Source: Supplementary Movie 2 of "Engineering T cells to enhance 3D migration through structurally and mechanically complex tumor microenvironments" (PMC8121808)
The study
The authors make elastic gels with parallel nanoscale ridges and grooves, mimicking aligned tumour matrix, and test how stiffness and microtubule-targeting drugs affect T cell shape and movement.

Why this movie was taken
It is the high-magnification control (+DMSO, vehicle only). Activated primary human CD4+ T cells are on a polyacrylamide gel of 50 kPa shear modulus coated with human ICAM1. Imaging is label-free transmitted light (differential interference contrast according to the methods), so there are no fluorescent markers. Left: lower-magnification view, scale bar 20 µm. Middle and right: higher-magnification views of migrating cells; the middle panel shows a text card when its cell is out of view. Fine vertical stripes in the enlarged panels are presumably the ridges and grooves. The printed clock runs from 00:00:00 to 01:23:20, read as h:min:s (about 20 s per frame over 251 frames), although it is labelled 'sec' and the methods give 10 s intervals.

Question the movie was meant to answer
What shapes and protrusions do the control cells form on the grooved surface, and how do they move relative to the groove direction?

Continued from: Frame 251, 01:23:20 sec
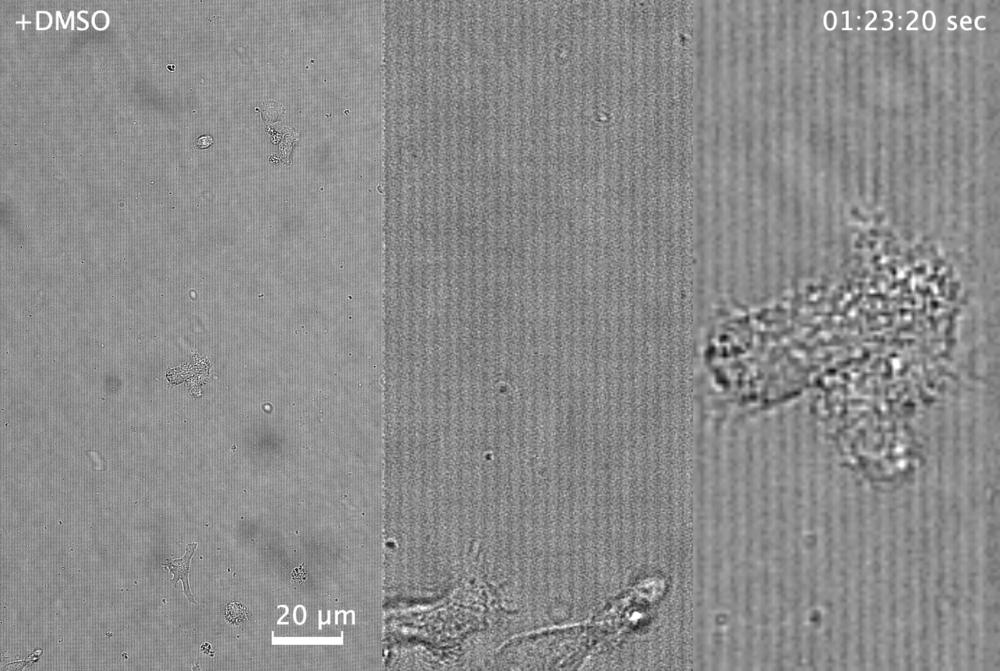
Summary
Activated T cells crawl by coupling actin-driven protrusion and rear contraction to ICAM1, probably through LFA-1; none of these molecules is labelled here. The slower enlarged cell first shifts about 29 µm as a compact sphere by 2:20, probably drifting, then arrests and spreads. It trails a cross-groove tail, crosses the grooves at about 1 µm/min and loses the tail by 27:40. It then moves along them, rounds, and repeatedly reshapes without lasting polarity. The faster cell keeps a thin front and rounded rear. It runs along the grooves to about 40:00, turns back with a small round body at its rear by 45:20, then runs mainly along the grooves at about 4.5–5.7 µm/min until about 1:17:20, shedding the body at 58:20. After collisions, this cell and its neighbour part, while the slower cell remains overlapped by another at 1:23:20. Speeds use the printed clock, which is probably right: the companion control movie advances 10 s per frame, so this one may show every second image.

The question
The movie answers this partly. Control cells form broad ragged lamellipodia (34:40, 1:06:40), tapered tails and corners with concave margins (13:20), short spikes often along the grooves (34:40), and slender branched shapes (1:23:20). The authors describe the lamellipodia as "on-ridge". Movement has no fixed relation to the grooves: after 34:40 about two thirds of the faster cell's path runs along them, but for the slower cell the along and across components are roughly equal. Among elongated outlines sampled across the field, about 38% lie within 30° of the grooves, where random orientation would give 33%. Guidance thus looks weak and intermittent. This fits vehicle-treated T cells on ICAM1 lanes, which meandered without detectable alignment (PMC10557721), and cancer cells on grooves, where Arp2/3-dependent lamellipodia competed with alignment (PMC6226003). Two followed cells, repeated sampling of the same individuals and no flat-surface comparison prevent measuring its strength.

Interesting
First, the faster cell turns by swinging its lamellipodium while its rear stays opposite. Actin assembly may shift along an existing front, steering without repolarisation. I am moderately confident in the sequence, less in the mechanism; imaging F-actin and the microtubule-organising centre during turns would test it.

Second, this cell pulls a stationary 3–4 µm body off the gel near 38:20, tows it for about 20 minutes and releases it at 58:20, after which the body moves nearly 10 µm in 20 s and comes to lie beside another cell. The rear may be sticky enough to capture small or dying cells, yet reversibly. Path speed is about 4.7 µm/min while towing along the grooves and 5.8 µm/min from 59:40 after release; whether the load matters is unknown from one case. Viability dye, ICAM- or LFA-1-blocking antibodies and many carrier/non-carrier comparisons would test this.

Third, collisions near 1:12:00 and 1:20:20 produce overlap without obvious recoil. Weak contact repulsion could help T cells pass through crowds, but two encounters give low confidence. Scoring direction before and after many labelled-cell contacts, with confocal imaging to resolve overlap, would test it.

